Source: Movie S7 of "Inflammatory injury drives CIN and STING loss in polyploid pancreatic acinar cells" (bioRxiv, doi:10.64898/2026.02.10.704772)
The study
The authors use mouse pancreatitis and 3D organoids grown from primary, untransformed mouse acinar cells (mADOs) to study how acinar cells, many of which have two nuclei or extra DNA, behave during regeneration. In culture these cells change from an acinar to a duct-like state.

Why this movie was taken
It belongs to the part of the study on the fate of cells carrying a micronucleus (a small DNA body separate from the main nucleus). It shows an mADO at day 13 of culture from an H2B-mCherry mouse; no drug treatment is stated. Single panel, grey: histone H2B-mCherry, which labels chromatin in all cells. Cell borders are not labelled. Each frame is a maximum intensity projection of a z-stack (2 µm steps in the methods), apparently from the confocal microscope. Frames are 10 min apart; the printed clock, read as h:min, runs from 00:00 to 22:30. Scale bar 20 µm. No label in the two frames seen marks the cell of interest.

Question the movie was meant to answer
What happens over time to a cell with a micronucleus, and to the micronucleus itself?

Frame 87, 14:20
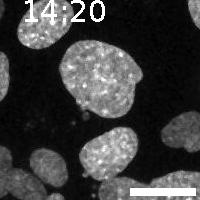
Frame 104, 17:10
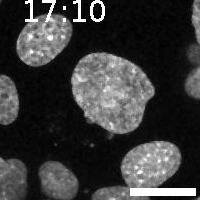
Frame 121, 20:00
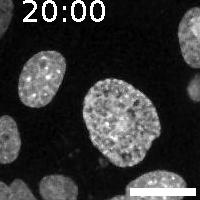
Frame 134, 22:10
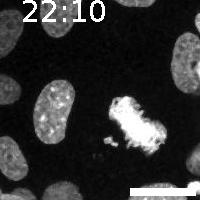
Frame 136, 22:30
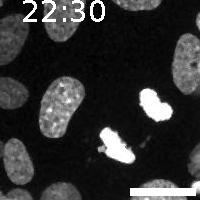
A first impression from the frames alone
Two micronucleus candidates become one condensed rod, stay off the plate, and probably lag in anaphase. Seen: two small H2B bodies that followed the large nucleus for hours are separate at 20:20. They form one brighter rod by 20:40, which stays off the plate through 22:00. A faint strand lies between the separating sets at 22:20-22:30, near the rod's last position. Inference: both bodies share the mitotic cytoplasm, because they compact only when this cell's outline is lost, which is the best ownership evidence in the movie. Their chromatin is not captured into the plate. Clustering of separate micronuclear pieces at mitosis could pass them on as one unit and so limit scattering. Known: mitotic tethering of shattered micronuclear fragments has been described in other cells. Weak points: 22:10 is a frame of overlap, borders are unlabelled, and a bridge remnant or acentric fragment could also give the strand.

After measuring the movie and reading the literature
Micronuclear DNA misses the plate, then probably lags
In the one dividing pancreatic organoid cell followed here, two tiny DNA bodies beside the nucleus come together in the image into one condensed speck that stays off the main chromosome plate, and a similar amount of signal then appears as a strand between the separating chromosome sets, so the stray DNA probably missegregates again.

What cannot be tested comes first. This is one division (1 of 1), with no cell borders, no depth and no end. The speck and the later strand cannot be linked directly, because the speck is hidden at the plate edge for one frame.

A micronucleus is a pocket of DNA left outside the main nucleus. The question is what its DNA does when the cell divides. In Movie S7 a large acinar nucleus carries a hollow body on its lower edge and a smaller spot nearby. In projection the two approach over hours, from about 6 um to 2-3 um, touch at 20:30 and show one peak from 20:40. Total signal does not clearly rise, so the object brightens by compacting. It does so after the main chromosomes begin to condense, while nearby specks and a neighbouring nucleus stay unchanged. That ties it to this cell by inference.

The speck stays off the plate, while moving steadily from 16 to 9 um from the plate centre. At 22:20-22:30 a strand lies between the separating sets. It has two beads, points within about 3 degrees of the axis joining the sets, and no other speck is left that could be the rod. Its signal (2126) is like that of the two bodies (2140), but the rod itself varies from 1660 to 2795, so this is loose support. I give 70% to failed alignment followed by lagging. The main rival is a new laggard from the plate; three zoomed divisions in Movie S6 show laggards or strands without a tracked micronucleus.

Several measurements limit the first reader's claim. Two maxima return at 21:40, and a one- versus two-spot fit is undecided, so fusion is not shown. The approach began before mitosis, so it is not specific evidence for a mitotic tether. The rod dims after 21:00 without explanation. A faint thread to the lower set is possible.

The paper cites S7 with Figure 4A and says the micronucleus is eventually reintegrated. Figure 4A most likely shows a different cell. In S7 no reintegration is seen before the film stops, so it better fits repeated error. The sequence is not described in what I read; Figure S6F is the nearest.

The nearest known result is in PtK1 cells, where micronuclear chromosomes condense late, misalign and lag. Misalignment is common in RPE-1, and shattered pieces stay clustered in DLD-1. What is left is one primary-cell example and the apparent pooling of two bodies. The z-stack, a centromere marker and later frames would decide it.

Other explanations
1. The strand is a new laggard or broken bridge from the plate, and the rod is hidden under the lower set (about 20%). For: 3 of 3 zoomed S6 divisions show laggards or strands without a tracked micronucleus; contact with the lower set at f135. Against: continuous approach, similar signal, no rod elsewhere.
2. The two bodies only overlap in projection (about 20%). For: MIP, two maxima at f131, fit undecided. Against: one compact object moving more than 35 px over nine frames, f125-133.
3. Debris outside the cell or in a neighbour (about 10%). For: no cell borders; other specks drift with the cell. Against: those specks do not compact.
4. Global focus, gain or display effect (about 3%). Against: steady neighbour. Local movement in depth could still explain the later dimming.
5. The beads are two sister chromatids or one stretched chromosome, not two tethered pieces: not excluded.
These overlap and do not add to 100%.

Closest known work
PMC6505630 (passages opened), the nearest: in PtK1 cells the photoactivated micronuclear chromosome condenses late, often fails to align and lags. Same behaviour with direct marking; differs in cell type and in following one marked body.
PMC6051344 (passages opened): RPE-1 cells, drug-induced; 77.3% of photoconverted micronuclear chromatids misalign.
PMC10307639 (passages opened): DLD-1 cells; pieces of a shattered micronuclear chromosome stay clustered through mitosis (13 of 13 events) via CIP2A-TOPBP1 and mostly go to one daughter. Same idea of a unit; no marker here, and our pieces come from two bodies apart in interphase.
PMC6679434 (passages opened): HeLa; micronuclei without kinetochores give anaphase fragments and new micronuclei.
PMC7502055, PMC9968706, PMC2851613: abstracts only; micronuclei persist, reincorporate or recur at mitosis in HeLa.
Left as new: one example in a primary, apparently untreated organoid cell, and the apparent pooling of two bodies.

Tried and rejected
Global focus or gain change: rejected. Bridge to both sets: not seen, but the lower gap stays slightly above halo, so a thread to that set is possible. Large off-plate clump as the source of the strand: rejected, it joins the lower set on the other side. Signal gain at fusion: not found. Proof of fusion by one- versus two-spot fit: undecided. Joining as a purely mitotic event: not supported, since the distance was already falling for hours. DNA amount from the max projection (rod about 0.3% of the nucleus sum): not used. Repeat in S1, S2, S6, S8: no suitable cell seen. Figure 4A as the same event: rejected.

